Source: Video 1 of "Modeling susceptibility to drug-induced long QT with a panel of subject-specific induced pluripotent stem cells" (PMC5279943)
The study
The authors gave healthy volunteers the QT-prolonging drug sotalol, took skin biopsies from the strongest and weakest responders, reprogrammed the fibroblasts into induced pluripotent stem cells (iPSCs), differentiated these into cardiomyocytes, and tested the cells' electrical responses to drugs in culture.

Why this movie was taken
It illustrates the recording preparation. Dissociated human iPSC-derived cardiomyocytes were seeded on one well of a 6-well microelectrode array (MEA) to form a monolayer touching the electrodes; recordings were generally made 5-7 days after seeding. The view is a single grey-scale transmitted-light panel with no fluorescent marker. The black discs are microelectrodes (nine per well, not all necessarily in view), and the black lines are their leads. The donor line is not stated and no drug is mentioned for this movie. The frame interval and real duration are not given. The printed bar reads "100 pixel"; it is not a calibrated length.

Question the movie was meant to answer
What, if any, activity does the cell layer show on the array without outside stimulation, and where and with what timing?

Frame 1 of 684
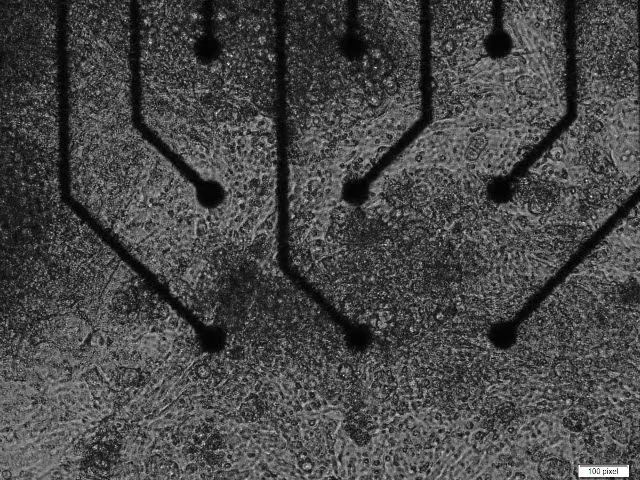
Human iPSC-derived cardiomyocytes have settled into a continuous sheet over the array, touching all nine electrodes, so each disc can sense the extracellular field potential of the cells above it. The layer is uneven: dense, granular patches, probably piled-up cells, sit between paler, thinner areas where elongated cells lie in parallel. Some of these could be non-myocytes, but without a marker I cannot tell.

From other work, such cells are electrically immature. Weak inward-rectifier potassium current (IK1) leaves their resting potential unstable, and funny current plus calcium cycling can drive it to threshold without a pacemaker. Sodium and L-type calcium channels then fire the action potential, calcium entry triggers sarcoplasmic reticulum release and myofilaments shorten, while gap junctions pass excitation to neighbours. Repolarization relies heavily on the hERG current IKr, which sotalol blocks; that is why this preparation can report QT susceptibility.

The movie asks whether the unstimulated sheet contracts, and whether its regions do so together. Motion would report contraction, and excitation only indirectly. This single frame shows an attached, apparently confluent layer with no obvious large gaps to interrupt conduction, but cannot say whether the cells are relaxed or mid-twitch, or whether they are coupled.

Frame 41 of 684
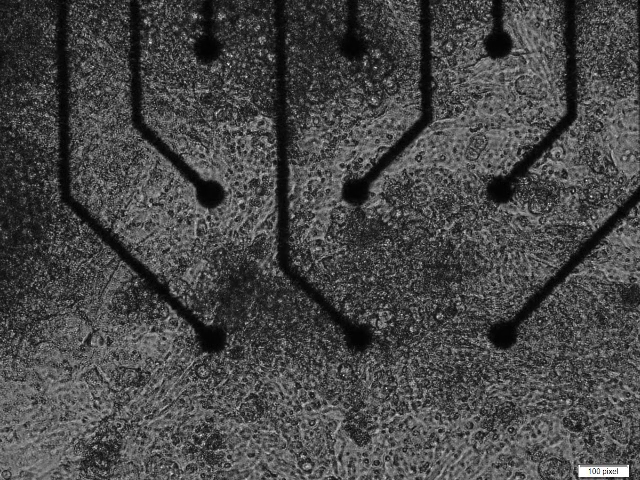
The attached sheet is at rest throughout this interval: the dense tissue around the lower-middle electrode, the strands near the lower-right lead and the thin cells between the middle electrodes all hold their positions relative to the fixed discs. Spontaneously active myocytes spend most of each cycle like this, with myofilaments relaxed while the resting potential drifts toward threshold, so stillness here does not mean the cells are inactive. It does give a clear relaxed shape against which a twitch should stand out.

The one thing that moves is a dark clump beyond the lower-right lead. It creeps slowly and looks more compact, while the cells beside and beneath it stay put. Contracting tissue would drag its attached neighbours, so the clump is more likely a loose cell aggregate or dead-cell debris drifting in the medium. It reports flow rather than excitation.

No beat has occurred yet, so rate and coordination are still open.

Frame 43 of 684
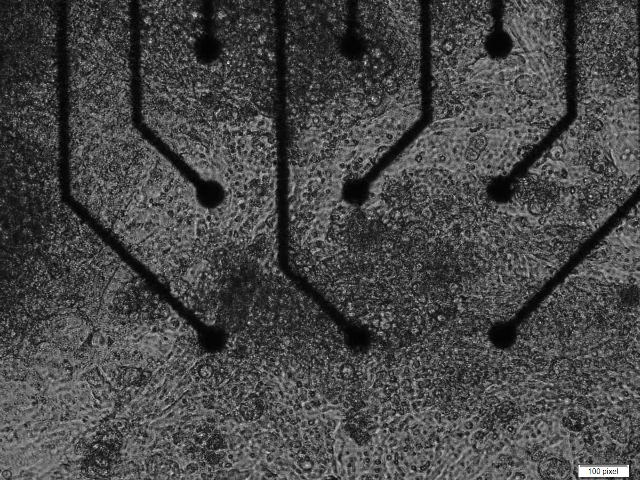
The sheet contracts spontaneously, its first beat in the movie, and much of the visible layer takes part. Between two successive images the tissue from the lower-left electrode past the lower-middle one slides toward the lower-right, strands beyond the lower-right lead slide the opposite way, and cells below the central electrode are drawn downward. They converge between the lower-middle and lower-right electrodes. The largest shifts are about a tenth of a disc's diameter. Discs stay fixed and opposed inward movement is what shortening myofilaments produce, so neither stage drift nor refocusing explains it.

The tissue along the upper row of electrodes moves too, but upward, away from the lower region, with an almost still band of thin cells between them. One patch pulling passively on the other would not move both apart like this, so each probably shortens under its own excitation. Calcium release after an action potential is the likely trigger, though none is recorded here. The rise is finished within one image, so no order of spread can be read.

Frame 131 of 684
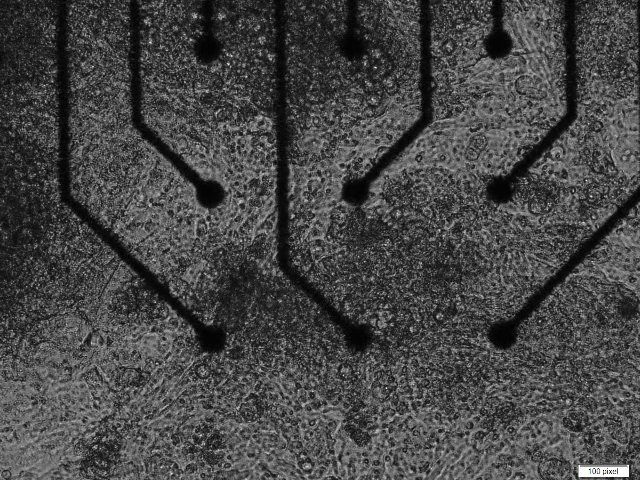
The sheet relaxes from its first beat, rests, and beats a second time within this interval, so the contraction repeats spontaneously. Most of the recoil is over within about six frames, and tissue around the lower-middle and lower-right electrodes then sits at its starting position. The second contraction begins about 50 frames after the first, draws the same cells toward the same place, and has recoiled within about ten frames. The return to one resting shape fits myofilaments releasing as calcium is cleared and the stretched layer springing back.

The second onset is caught part-way: tissue along the upper row has started to move while the region around the lower electrodes has barely begun. This hints that the upper region contracts first, though the delay is shorter than one image and rests on one beat.

The dark clump beyond the lower-right lead keeps drifting across the still cells, with only a small nudge during the beat. It is loose material and is not the contracting tissue.

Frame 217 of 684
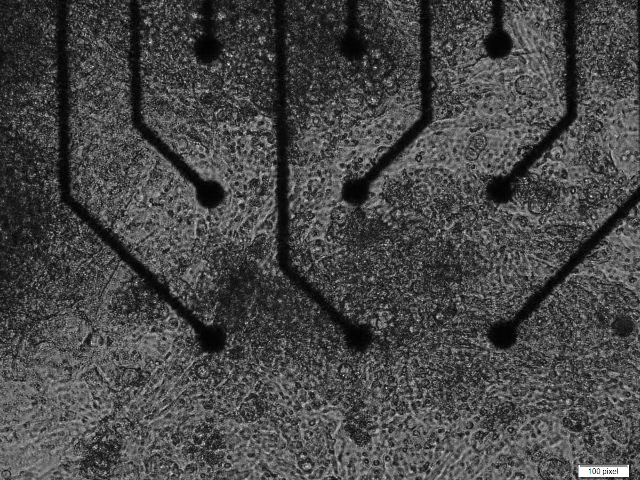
The sheet beats twice more in this interval, keeping up a repeating rhythm of roughly one contraction per 50 frames. Each time, tissue around the lower-left and lower-middle electrodes slides toward the lower-right one, the far side moves in to meet it, and everything has recoiled within about ten frames; the interval ends at rest. The same pattern on every beat indicates the same myocytes being excited through the same connected layer.

The second of these beats is caught in mid-rise. Tissue along the upper row is already fully shifted while the lower region has covered only about two-thirds of its travel, so the upper region again leads. Excitation arriving there first is a likely reason, but faster shortening in the upper cells could give the same order.

The dark clump beyond the lower-right lead keeps drifting in one direction and becomes rounder. Cells around it stay put between beats, and it is nudged slightly toward the lead during each. It is probably a loose aggregate or debris resting on or just above the sheet.

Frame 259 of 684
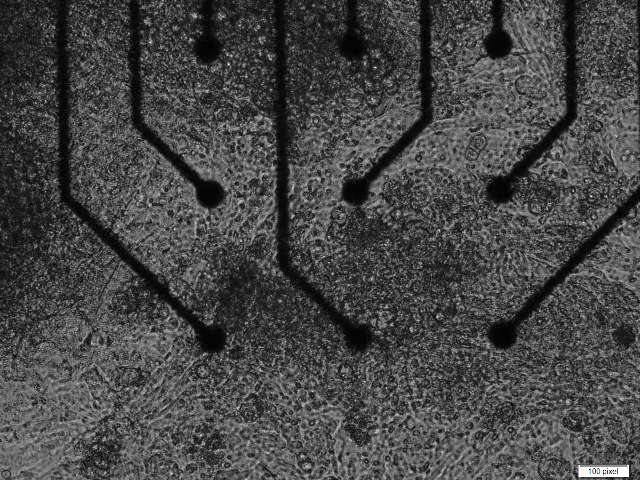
The sheet contracts once in this interval, its fifth beat, and is at rest again by the end. The onset comes about 45 to 48 frames after the previous one, and the dense tissue near the lower-middle electrode moves and recoils within about ten frames in the same converging pattern. The upper-row tissue again starts to shift before the lower region, which makes its lead look like a property of the preparation rather than chance.

For about half the interval before this beat, and after it, the tissue is still. That is relaxation between beats, when funny current, calcium cycling and weak IK1 would be expected to bring the cells back toward threshold; none of these is visible here.

The dark body beyond the lead has moved a little farther and changed from nearly round to more angular, while the cells around it keep their places. A loose aggregate or piece of debris turning as it drifts would do this, so it says little about excitation.

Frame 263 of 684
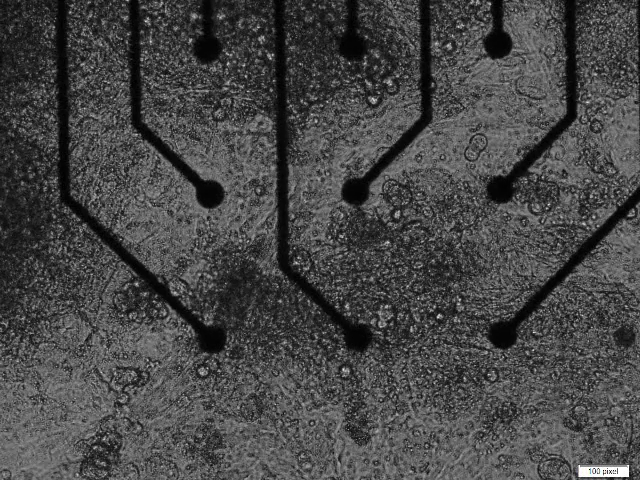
The sheet does not visibly contract here. The cells change appearance across the whole field within four frames, most likely because the focal plane moved. In the thin area between the middle-row electrodes, small dark-centred bodies give way to smoother, flatter cells, while large rounded outlines sharpen beside the upper-middle and central electrodes. Discs, leads and the dense patches keep their positions. A beat of this sheet draws tissue sideways toward one place, most strongly in the lower region; this change alters thick and thin regions together and has no such pattern. It also comes only about 20 frames after the last beat, well inside the usual pause of about 50.

The new view suggests a layered culture, with spread cells and rounded or swollen cells probably at different heights; some of the latter may be loosely attached or dying. The dark body beyond the lower-right lead barely moves yet looks paler and rounder, so its earlier change in outline may partly reflect focus rather than turning.

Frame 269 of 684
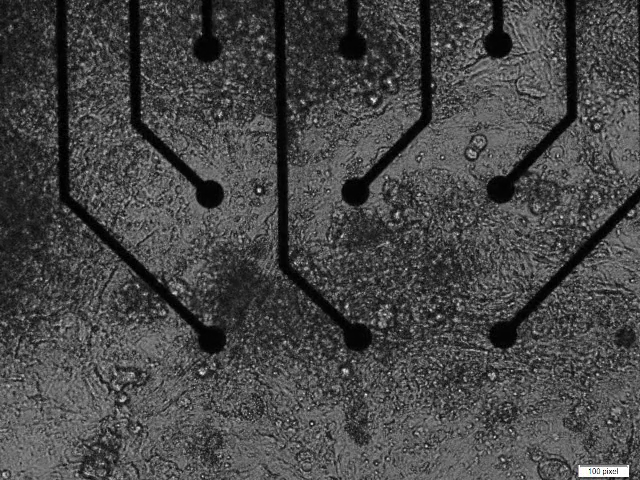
The sheet still shows no contraction and is at rest between beats. Focus continues to shift, now apparently toward the array surface, because the fixed disc edges sharpen along with the elongated cells. The parallel strands above the lower-right electrode and the wrinkled cell borders around the upper-right one stand out, while the large rounded outlines beside the upper-middle and central electrodes fade. The dense patches stay in place and nothing shortens and recoils.

The spread cells therefore probably lie against the array, with many rounded or swollen cells above them. Cells closest to a disc should contribute strongly to its field potential, so this lower layer matters most for recording, although the elongated cells could be myocytes or stromal cells. The dark body beyond the lower-right lead hardly moves, and about 30 frames have passed since the last onset, so the quiet is expected.

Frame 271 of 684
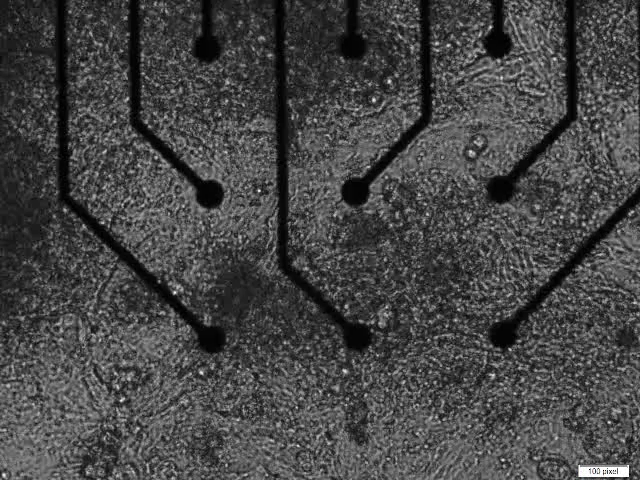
The sheet again does not contract and remains at rest between beats. Its cells change contrast across the whole field within two frames while the discs, leads and dense patches keep their places, so focus is still moving. Thin, spread cells now stand out as wavy strands below the upper-right electrode, and a fan of aligned cells appears between the middle-right electrode and the lower-right lead. The attached pair of rounded cells near the middle-right disc blurs without moving, as does the dark drifting body.

The array edges also soften slightly, so focus has probably passed its sharpest position there. Defocus can strengthen the outlines of thin transparent cells, which makes my earlier assignment of layers to specific heights less secure.

The sheet does seem to contain locally aligned bundles pointing in different directions. In other cardiac cultures, coupled myocytes conduct faster along their long axis, but these cells could be stromal, and nothing here shows which way the beats travel through them.

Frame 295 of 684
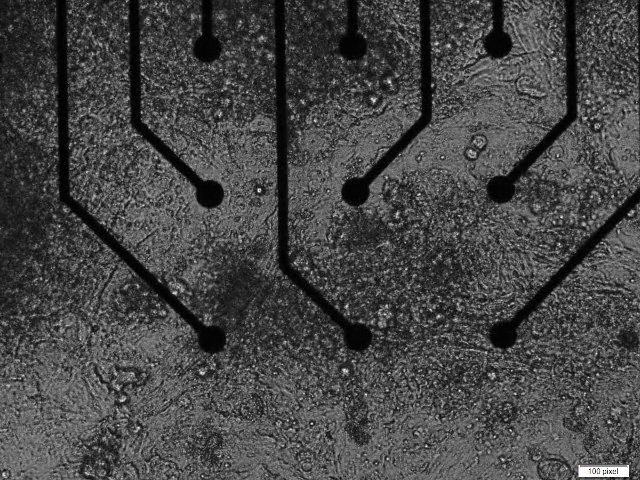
The sheet does not contract in this interval. The attached pair of rounded cells near the middle-right electrode, the dense patches and the tissue borders keep their positions, and nothing converges toward the lower electrodes as it does in a beat. Nearly 60 frames have now passed since the last onset, the longest pause so far, so the interval between beats varies; defocus could have hidden a very weak twitch, but not one of the usual size.

Cell texture instead sharpens gradually across thick and thin regions alike, because focus is returning. The cells in the thin area between the middle-row electrodes now look flat and smooth, and the coarse fan of strands near the lower-right lead becomes finer but keeps its direction. That supports real local alignment, although defocus had exaggerated its relief.

Rounded cells now sharpen together with the disc edges, so I withdraw my earlier claim that many sit clearly above the spread cells; their heights are unresolved. The dark body creeps slightly away from the lower-right lead, over cells that stay put.

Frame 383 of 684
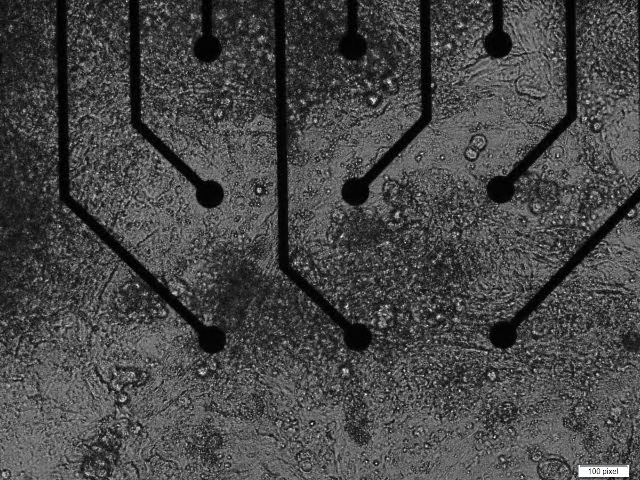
The sheet beats twice more in this interval, ending the long pause almost at once. A contraction begins within the first few frames, about 60 frames after the previous onset, and another follows nearly 60 frames later. In both, the tissue near the lower-left and lower-middle electrodes slides toward the lower-right one while strands beyond the lower-right lead slide inward, and all recoil within about ten frames. Focus changed the look of the cells but not the pattern, so the same tissue is contracting in the same way.

The second onset is caught part-way: tissue along the upper row has already covered about two-thirds of its travel while the lower region has covered about a quarter. The two regions are separated by thin cells that hardly move, so a pull transmitted from one to the other is an unlikely link. Excitation conducted through those thin cells is more probable, but is not recorded here.

The dark body drifts a little farther from the lead and slows, as loose material would.

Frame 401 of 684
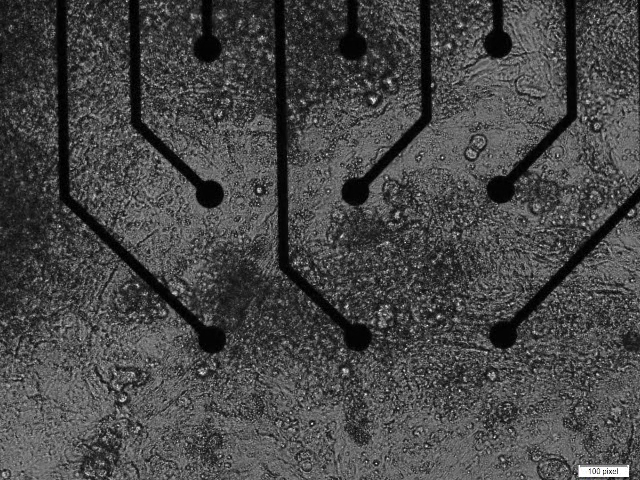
The sheet is at rest between beats. The dense tissue below the central electrode, the clustered cells beside the middle-right disc and the attached pair of rounded cells all keep their spacing to the fixed discs, with texture varying only at the level of image flicker. The last contraction began about 45 frames ago, so the next is nearly due at the usual spacing of about 50.

No slow tightening precedes it: the dense tissue keeps its fully relaxed shape. Myofilaments in this layer therefore seem to release completely after each beat and hold no visible extra tension, as expected if calcium falls back to its resting level. Pacemaker depolarization would be building in some cells now, but that is electrical and leaves no mark in this view.

The dark body beyond the lower-right lead barely moves while the sheet is still.

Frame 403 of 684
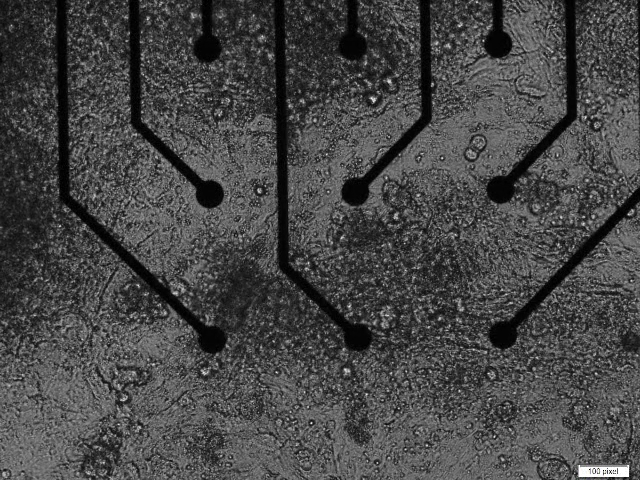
The sheet contracts again, its eighth beat, about 48 frames after the previous onset. Between two successive images, cells just below the central disc are drawn downward, the rounded cluster beside the lower-middle electrode and the bright cell below that disc slide toward the lower-right electrode, and strands beyond the lower-right lead come in from the other side. The discs stay fixed, and the thin cells between the left and central electrodes of the middle row hardly move. Opposed movement toward one place is what shortening myofilaments produce; stage drift and refocusing are excluded.

Many patches of the layer shift in this same image, including the upper-row tissue, which again moves upward, away from the lower region. The shortening is complete within one image here, so this beat gives no order of spread. Calcium release after an action potential is the probable trigger, although no electrical signal is seen. The tissue was still until just before, so the onset is abrupt, as expected of an excited twitch rather than slow contracture.

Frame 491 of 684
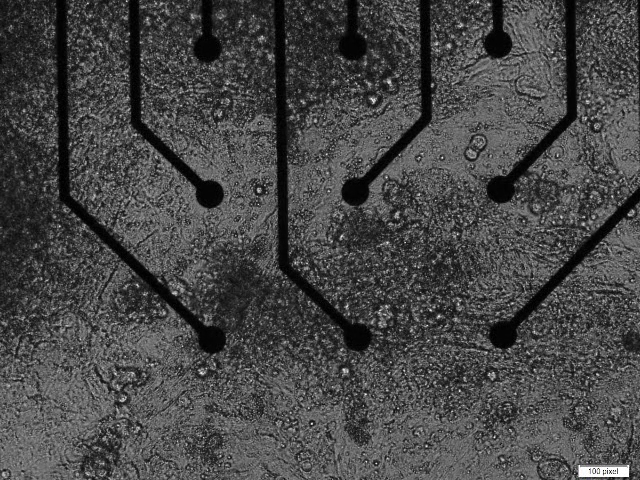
The sheet relaxes from the beat at frame 403, rests, and beats once more before the interval ends. The bright cell just below the lower-middle disc and the rounded cluster beside it slip back within about ten frames, and the tissue then stays in its relaxed shape. In cardiomyocytes, relaxation follows calcium re-uptake by SERCA and export by the sodium-calcium exchanger, though neither is visible here.

The next contraction comes a little over 60 frames after the last onset, the longest pause yet, and is as large as any before. It draws the same tissue toward the same place and recoils as quickly. A long pause followed by a normal beat fits irregular pacemaking better than a failing contraction.

Its onset is caught part-way. Tissue along the upper row has covered most of its travel when the lower region has covered only about a third, repeating the order seen before. The whole sheet is back at rest by the end.

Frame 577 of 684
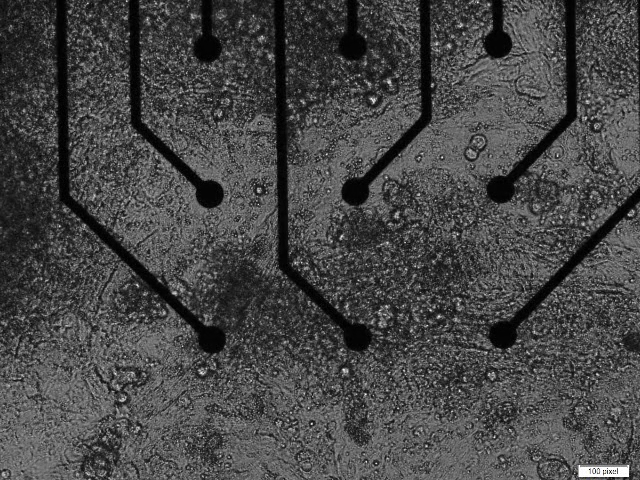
The sheet beats twice in this interval and ends at rest. The first contraction begins about 54 frames after the previous onset, the second only about 40 frames later, the shortest pause so far. In each, the rounded cluster beside the lower-middle disc slides toward the lower-right electrode and returns within about ten frames, and strands beyond the lower-right lead move in from the opposite side.

The pause before a beat has now ranged from about 40 to a little over 60 frames, while the spatial pattern never changes. That suggests variation in when excitation starts rather than in how the layer responds. In other work, beat intervals of human iPSC-derived cardiomyocyte clusters varied by only about 3% (PMC6773847), so this layer looks less regular, although few beats are sampled.

Both onsets are caught part-way, and the upper-row tissue leads the lower region in each. The dark body beyond the lower-right lead hardly moves except for slight nudges with the beats.

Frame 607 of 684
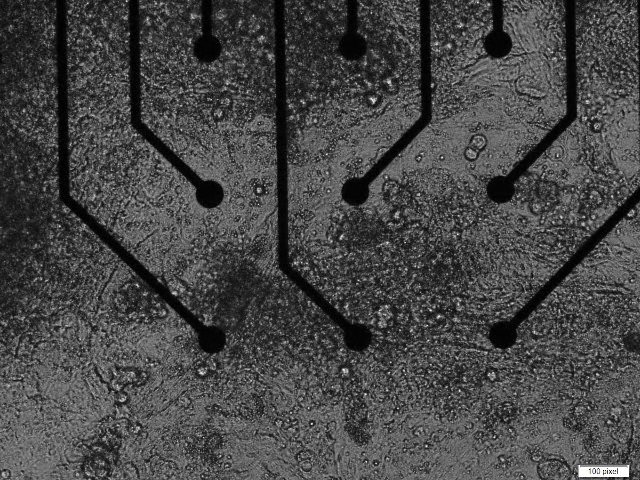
The sheet is at rest throughout this interval. Image texture varies most in the dense patch beside the lower-left electrode, but the bright cells just below that disc, the small clump across its lead and the rounded cluster by the lower-middle disc all keep their places. Nothing shortens and recoils.

This is the pause between beats: by the end, almost 50 frames have passed since the last onset, close to the usual spacing. The quiet tissue has returned to the same relaxed shape as before, so the two closely spaced beats left no lasting shortening that would suggest calcium building up between contractions. Calcium itself is not visible here.

The dark body beyond the lower-right lead barely moves, which fits loose material with no beating tissue beneath to nudge it.

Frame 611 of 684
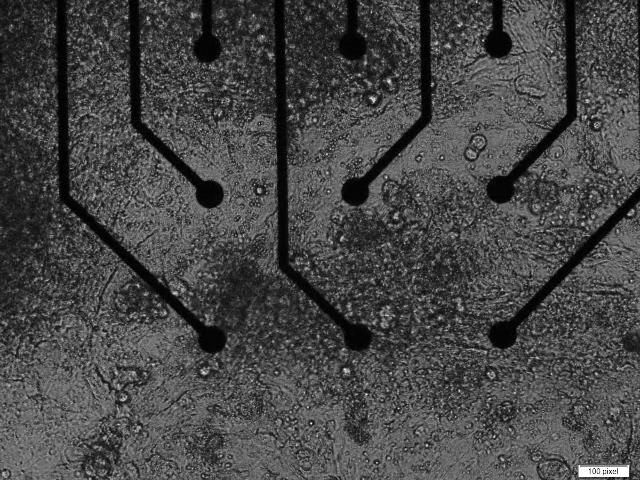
The sheet contracts again, about 50 frames after the previous onset. It is still at rest until the last image before this one, and then cells below the central electrode are drawn down into the dense tissue, the dark clump below the lower-middle electrode edges up, and the patch beside the lower-left electrode slides toward the lower-middle one. Parallel strands beyond the lower-right lead slide toward that lead. The discs and leads stay fixed and the attached pair of rounded cells hardly moves, which argues against stage drift, and opposed movements are hard to explain by refocusing.

The onset is fast, as expected when an action potential triggers calcium release and myofilaments shorten. Tissue along the upper row moves upward in the same image and has travelled relatively farther than the lower region. The nearly still band of thin cells between them makes passive pull an unlikely link, so conducted excitation remains the better explanation for their shared beat.

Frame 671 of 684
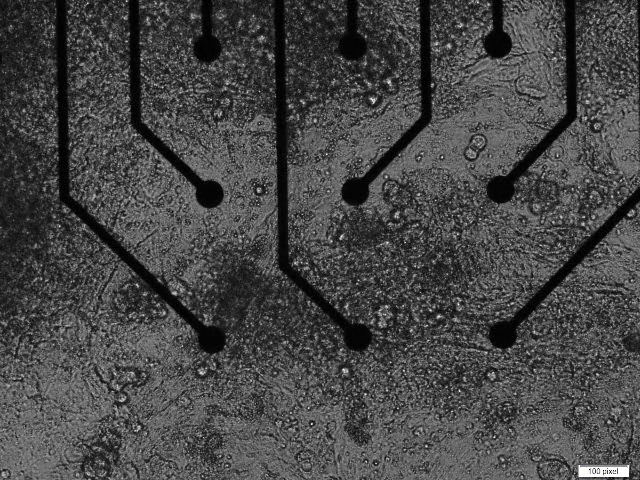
The sheet relaxes after the beat at frame 611. The rounded cluster beside the lower-middle electrode slips back toward the disc and regains its crisp outline, and the bright cell just below eases back. Almost all of this recoil is over within ten frames. The strands beyond the lower-right lead also return to rest, while tissue along the upper row has recoiled farther than the dense lower tissue at the same moments, so the region that tends to start first also releases first.

Shortening took at most one or two successive images and relaxation about three, so relaxation was slower, as expected when calcium must be cleared before myofilaments release. Repolarization, partly through IKr, would normally end the calcium entry, but it is not visible here.

The tissue then stays still to the end of the interval, with no further twitch. About 60 frames have passed since the last onset, so this is one of the longer pauses in an uneven rhythm.

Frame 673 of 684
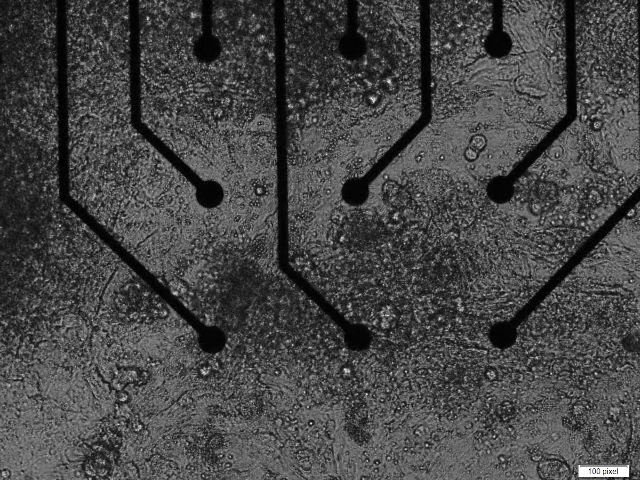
The sheet contracts again, its thirteenth beat, a little over 60 frames after the last. Between two successive images, the rounded cluster beside the lower-middle electrode moves away from the disc, the bright cell just below slips the same way, and cells below the central electrode shift downward into the dense tissue. Discs and leads stay put and the attached pair of rounded cells moves very little. Strands beyond the lower-right lead are drawn toward it, and tissue along the upper row moves upward, repeating the pattern of every earlier beat.

The contraction is among the largest in the movie despite the long pause, so the layer remains fully excitable. A longer rest could let the sarcoplasmic reticulum refill more completely and strengthen the twitch, but sampling near the peak could also explain the difference. The drifting dark body edges back toward the lead, nudged by the contraction. No recoil is seen yet.

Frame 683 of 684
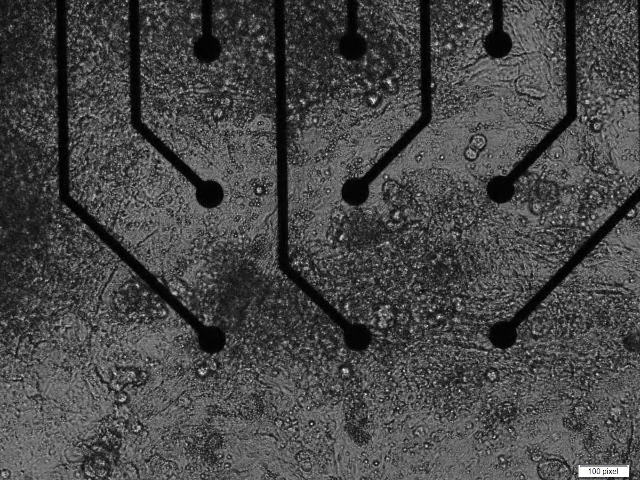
The sheet relaxes from its thirteenth contraction, and the movie closes with it near rest. The rounded cluster beside the lower-middle electrode is still displaced in the first image, then slips back toward the disc and is almost home within six frames. The bright cell just below eases back, cells below the central electrode recoil upward, and strands beyond the lower-right lead return too. The dark body moves slightly outward again, supporting a nudge from the beating tissue.

The unstimulated layer therefore beats repeatedly, with onsets about 40 to 63 frames apart and a mean near 52. If the file were played in real time at 30 frames per second, that would be about 34 beats per minute; the true timing is not stated. Upper and lower regions contract together on every beat, and wherever a rise was caught part-way the upper region led. This fits a functionally connected sheet with excitation entering from the upper side, but field potentials would be needed to show it.

